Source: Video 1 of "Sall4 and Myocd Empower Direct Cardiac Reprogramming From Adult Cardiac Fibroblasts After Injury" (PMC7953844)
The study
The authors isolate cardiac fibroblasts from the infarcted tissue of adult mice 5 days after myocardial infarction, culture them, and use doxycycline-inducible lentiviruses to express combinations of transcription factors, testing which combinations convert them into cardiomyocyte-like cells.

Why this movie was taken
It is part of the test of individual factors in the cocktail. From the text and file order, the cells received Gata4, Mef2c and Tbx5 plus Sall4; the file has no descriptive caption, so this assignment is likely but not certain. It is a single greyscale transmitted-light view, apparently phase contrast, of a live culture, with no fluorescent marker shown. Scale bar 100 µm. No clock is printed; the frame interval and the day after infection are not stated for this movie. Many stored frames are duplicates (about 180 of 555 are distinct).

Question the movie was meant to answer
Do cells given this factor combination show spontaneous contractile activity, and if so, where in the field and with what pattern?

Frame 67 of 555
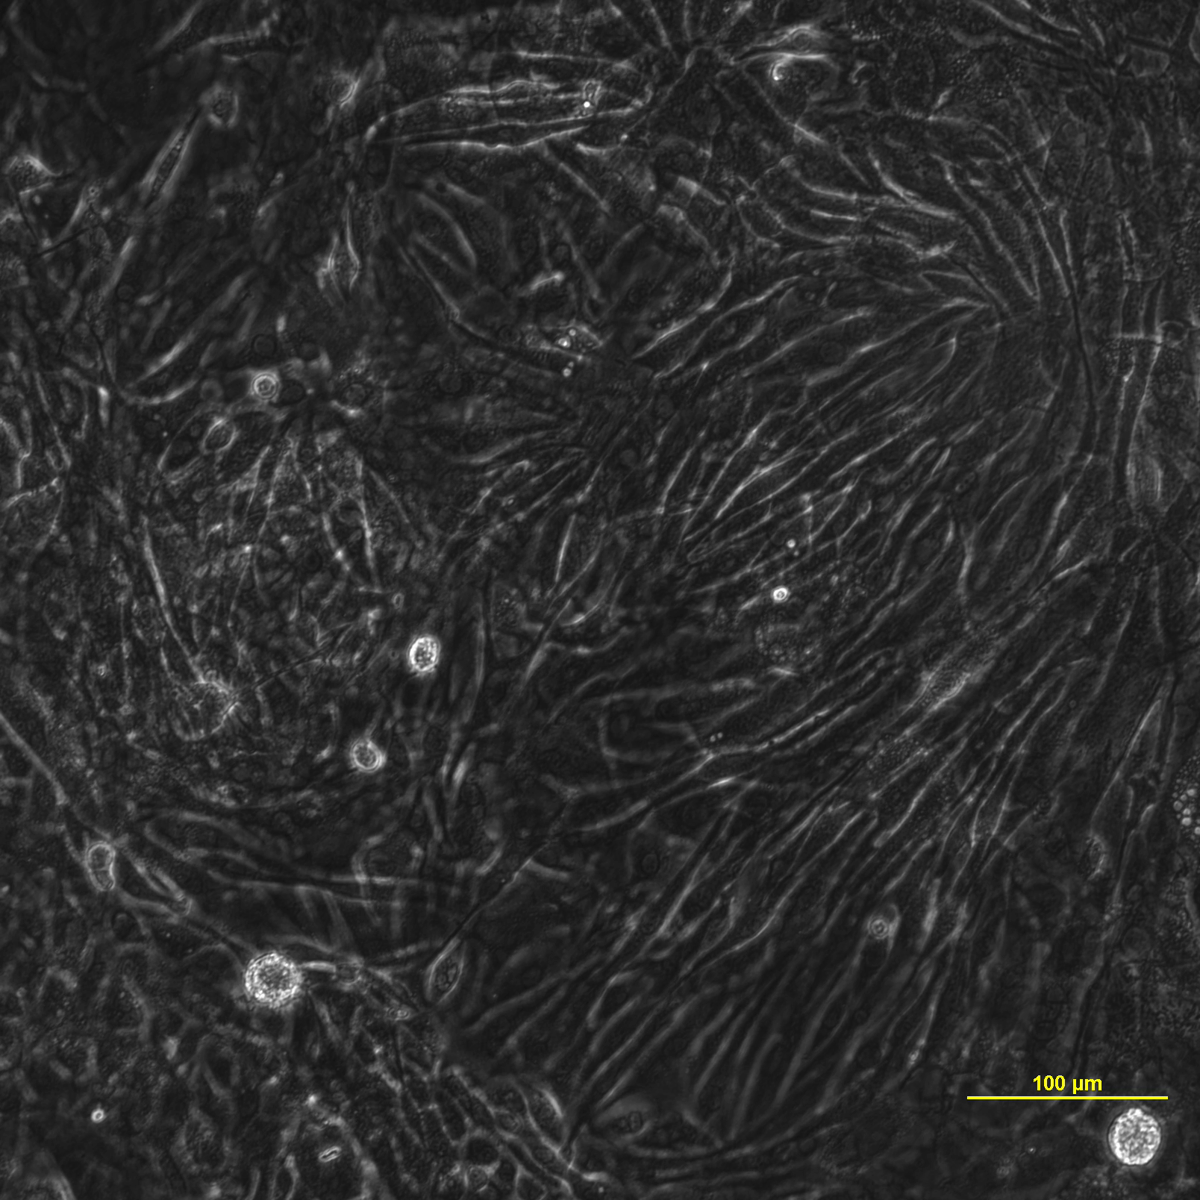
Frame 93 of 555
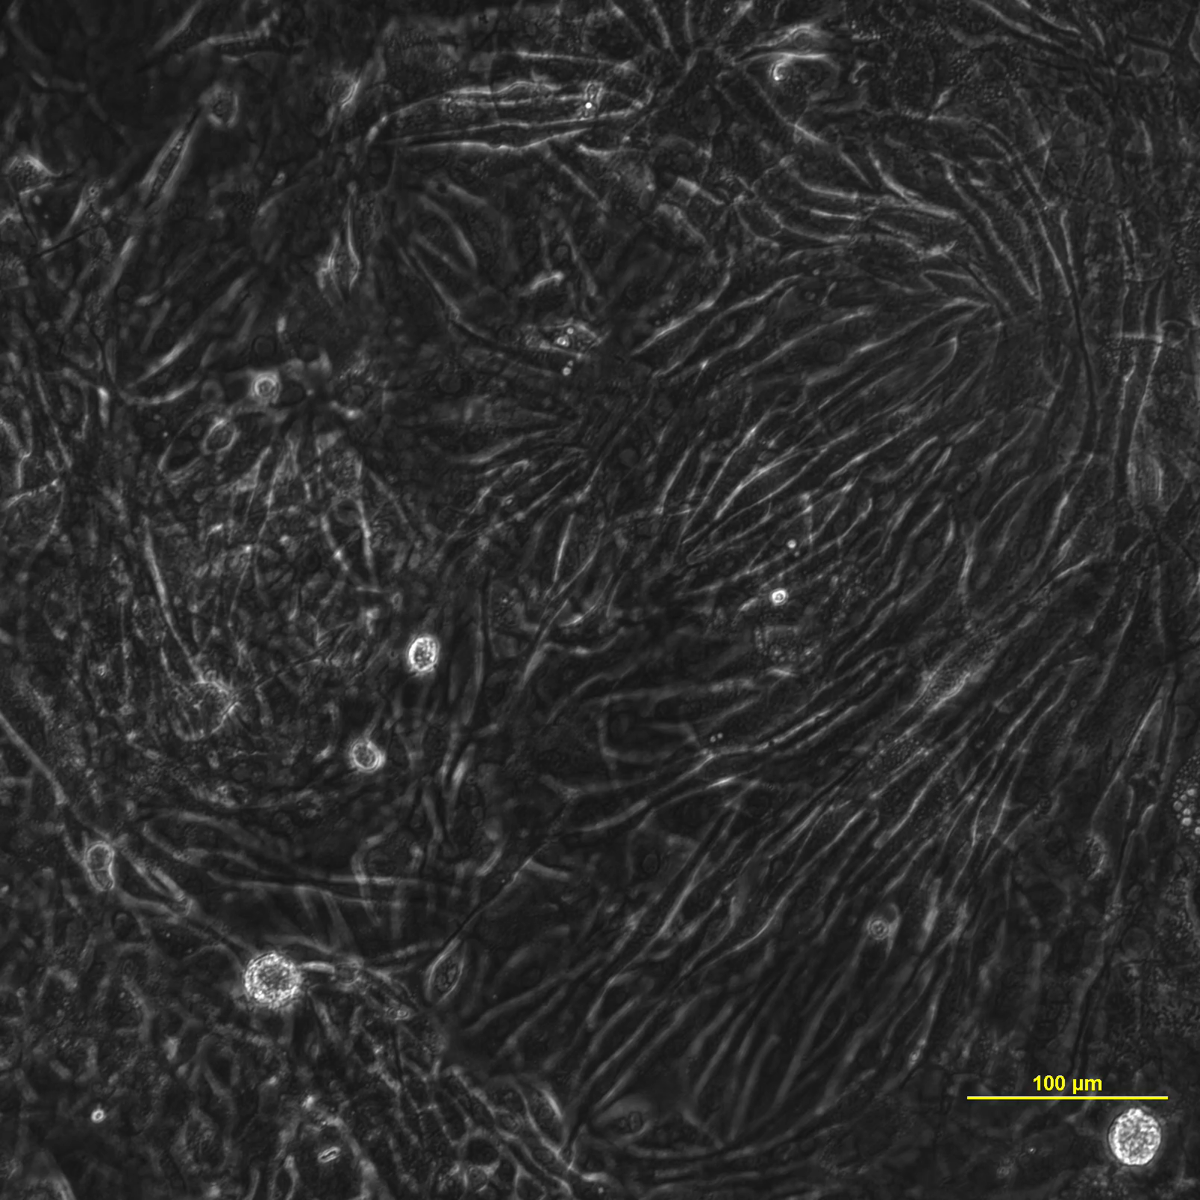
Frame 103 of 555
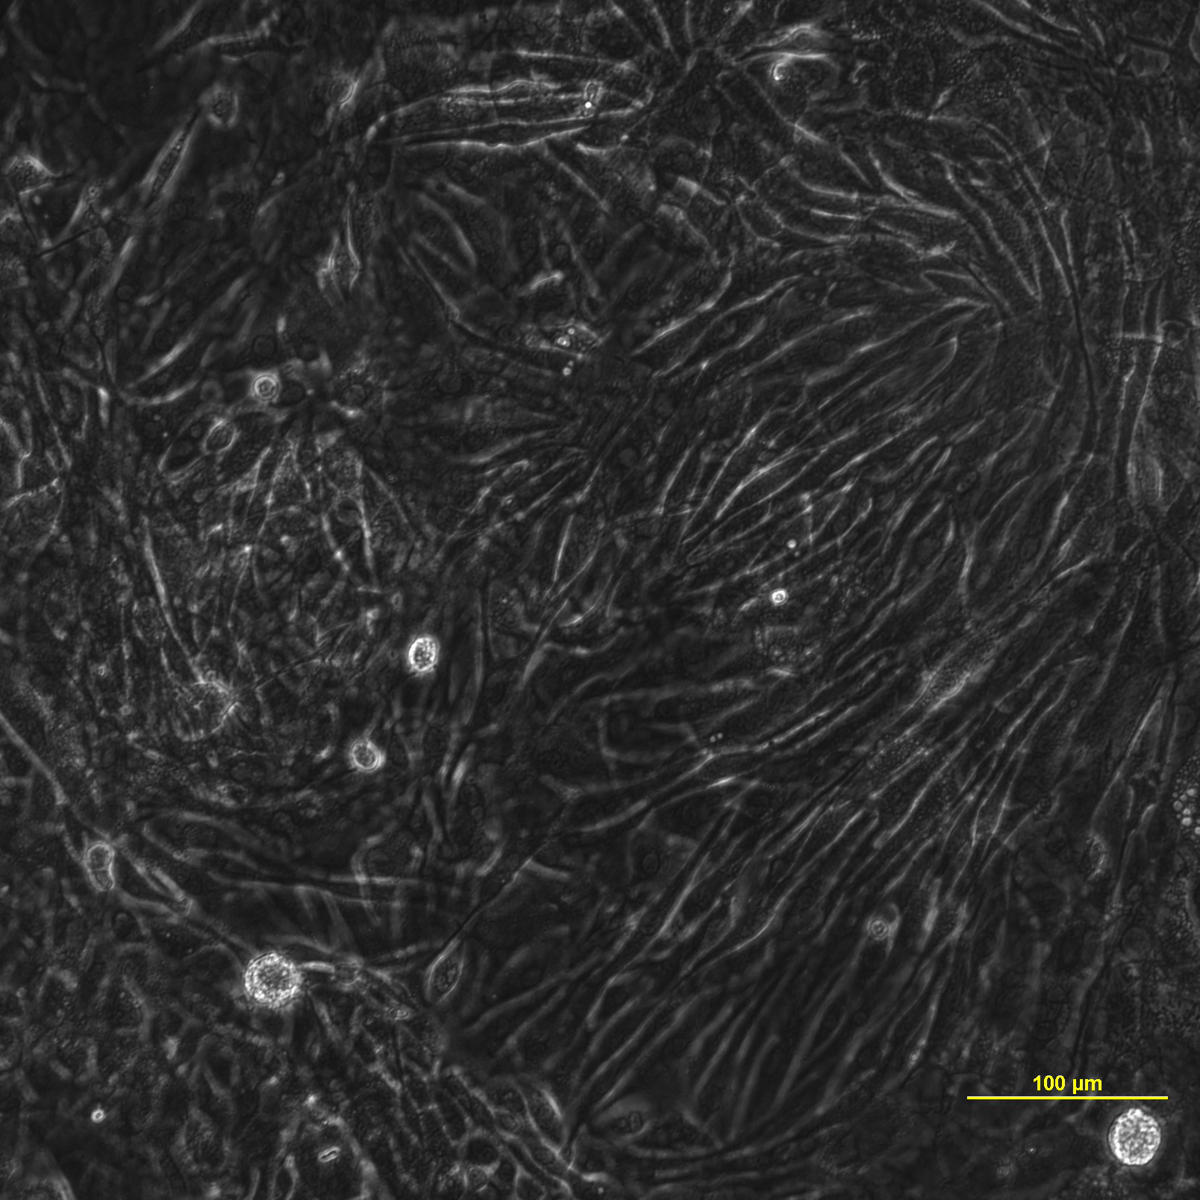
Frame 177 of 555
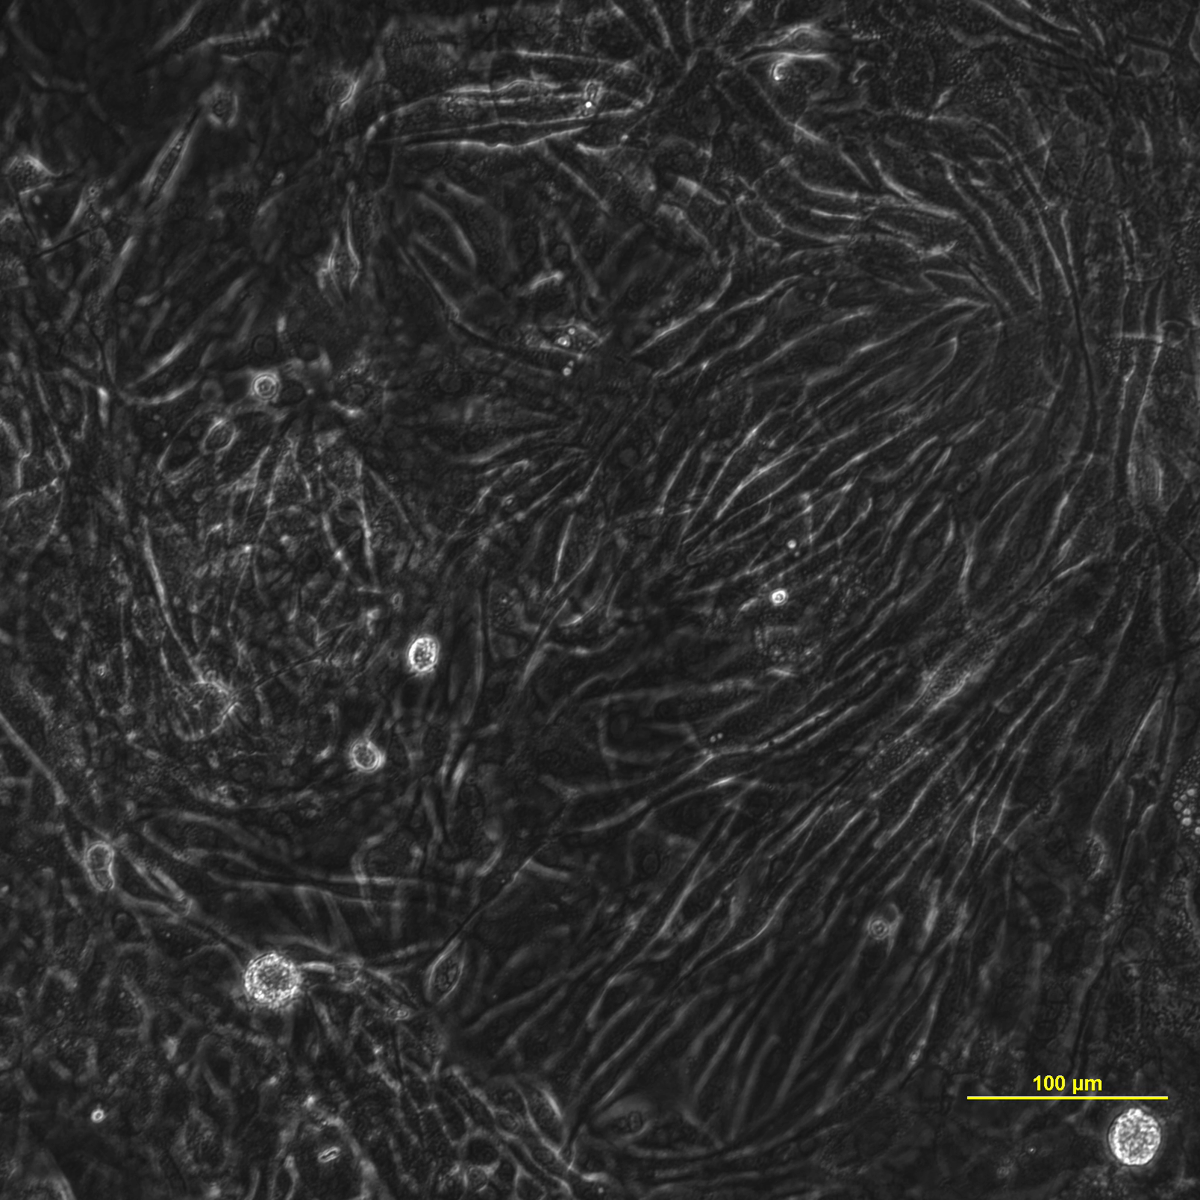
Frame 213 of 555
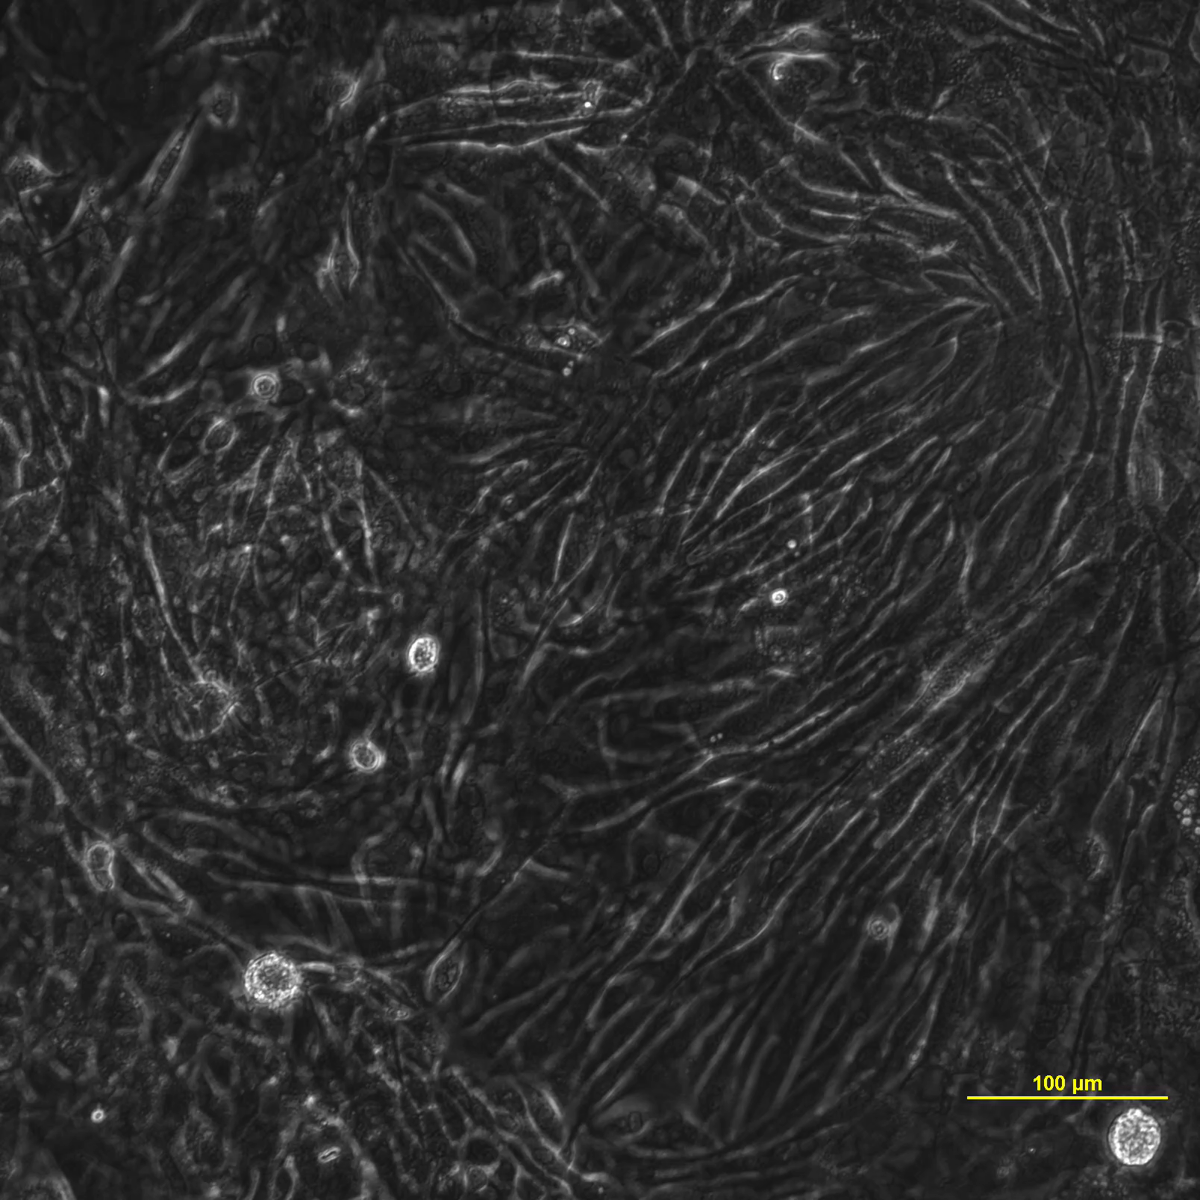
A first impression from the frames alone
The bundle keeps its rhythm whatever the patch does: two pacemakers, one apparently protected from the other. The bundle beats every 157–158 frames. A patch beat falls 37 frames after the first bundle beat (94), with the second (214) and 28 frames before the fourth (501), and none of these changes the bundle's interval by more than one picture renewal. In established electrophysiology, a pacemaker excited by a neighbour in mid-cycle is usually reset. The missing reset suggests that the patch's signal does not enter the bundle, as in parasystole with entrance block. It also argues against stretch as a trigger: the bundle pulls strongly at 57, 371 and 529, and the patch does not fire within the next renewal. The timing was measured in the movie; entrance block is inference from few beats, and a period of 17 renewals hides jitter of about one renewal.

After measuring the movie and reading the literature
Two beating regions, sometimes independent, sometimes in step
Two neighbouring groups of reprogrammed heart-like cells beat mostly out of step in one recording (1 of 3 left-group beats coincides with the right group), but in a second recording of the same field all 3 left-group beats start with or just after a right-group beat, so a permanently protected rhythm is not supported; whether the two are weakly linked is untested.

No electrical recording, pacing or gap-junction block is available, so every statement about coupling or block is untested inference from movement.

The two rhythms seen by the first reader are real. In Movie 1 a right-hand bundle contracts 4 times (57, 214, 371, 529) and a left-hand patch 3 times (94, 214, 501). Displacement fields separate them. In 2 of 3 patch beats the bundle barely moves, and 3 of 4 bundle beats have no patch contraction within one picture renewal. Full reset of the bundle at 94 or 501 is therefore excluded.

Two parts of the claim are weaker than written. The near-perfect 157-158 spacing partly reflects coarse sampling: the second bundle beat was caught at a third of its amplitude and peaked at 223, which puts it about 3-4 frames late (inference), so a phase shift of a few per cent is not excluded. And at 214 both regions contract together, while the beat at 94 may have met refractory cells. That leaves 1 clear test, at 501, and clusters with no working connection explain it without a protected focus.

Movie 2 is the same field in red fluorescence (overlay); the likely marker is Myh6-mCherry (inference). There the bundle beats at 65, 241, 389 and 546, with intervals of 176, 148 and 157, so its rhythm is not fixed. 3 of 3 patch beats begin in the bundle's picture or the next. Against this, the fourth bundle beat has no patch beat in the two renewals before the file ends. Over both movies, 4 of 6 patch beats and 4 of 8 bundle beats coincide.

Against independent rhythms, a narrow window chosen after the fact gives pooled p of 0.001-0.003, but a window of two renewals either side gives 0.014-0.086, and the circular-shift test ranges from 0.0105 to 0.082. This is suggestive, not proof. I favour weak, intermittent coupling between these two regions, with independent clusters a serious rival; entrance block into the bundle is not supported. The order of the recordings, and any effect of fluorescence light, are unknown.

The paper uses both movies only to show beating; I found no timing analysis in the text searches or in Figures 1, 2 and 7 and supplement pages 1, 4 and 5. The nearest known result is loss and recovery of synchrony between heart cells joined by a fibroblast (PMC3123623). What is left as new is one pair of regions in one field of reprogrammed cells showing both patterns. Longer simultaneous recording with pacing of one region would settle it.

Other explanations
1. Two uncoupled clusters with similar slow rhythms that happened to be in step in Movie 2 (about 33%). For: Movie 1 alone needs nothing more (1 coincidence in 3; circular-shift p = 0.39); wide-window tests do not exclude it for both movies. Against: the patch followed both a long and a short bundle interval.
2. Mechanical triggering of the patch by the bundle (about 10%). For: 3 of 3 Movie 2 patch beats follow or accompany a bundle pull. Against: 3 of 4 equally large pulls in Movie 1 (57, 371, 529) had no patch contraction in the same picture. The reader's argument against stretch holds for Movie 1 only.
3. Parasystole with entrance block into the bundle (about 5%). For: 2 missed resets (94, 501). Against: 94 may fall in the refractory period, leaving 1 clear test; 214 is a coincidence; nothing shows that a signal ever reaches the bundle; bundle rhythm is not fixed in Movie 2.
4. Drift, codec or looping artefact (under 2%). Keyframe steps identified; control residuals show no loop; motion is local and directional.

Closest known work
Nearest: PMC3123623 (opened by passages): cardiomyocytes with different rhythms joined through a fibroblast become synchronised, lose synchrony for under 30 beats and regain it. Same: beating units in and out of step. Differs: primary cells on a chip with known links. Left as new: only that one pair of regions in one field of reprogrammed infarct fibroblasts shows both patterns in two recordings.
PMC12900431 (opened by passages): phase response curves of hiPSC-cardiomyocyte spheroids and modulated parasystole; the test this finding needs.
PMC4710702 (opened by passages): regional loss of calcium synchrony in iPS-cardiomyocyte clusters; differs in cell source and readout.
PMC8178324 and PMC8920264: abstract openings only, not opened.

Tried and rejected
My first draft said the left group follows the right every time in Movie 2; wrong, since the fourth bundle beat is not followed before the file ends. Looping or splicing: control residuals show no repeat. Codec steps: 120-frame spacing, small beside the beats. Passive pull of the bundle by the patch at 214: rejected, because the bundle moves in its own contraction pattern (cosine 0.89-0.96) and patch-only beats barely move it. First analysis of Movies 2 and 4 used the green channel, empty because they are red fluorescence; discarded and repeated. A check returned no output. A spot inside the bundle twitched at 11, 168 and 325, each 46 frames before a bundle beat, but the fourth came at ~455, 74 frames before; too few to claim.

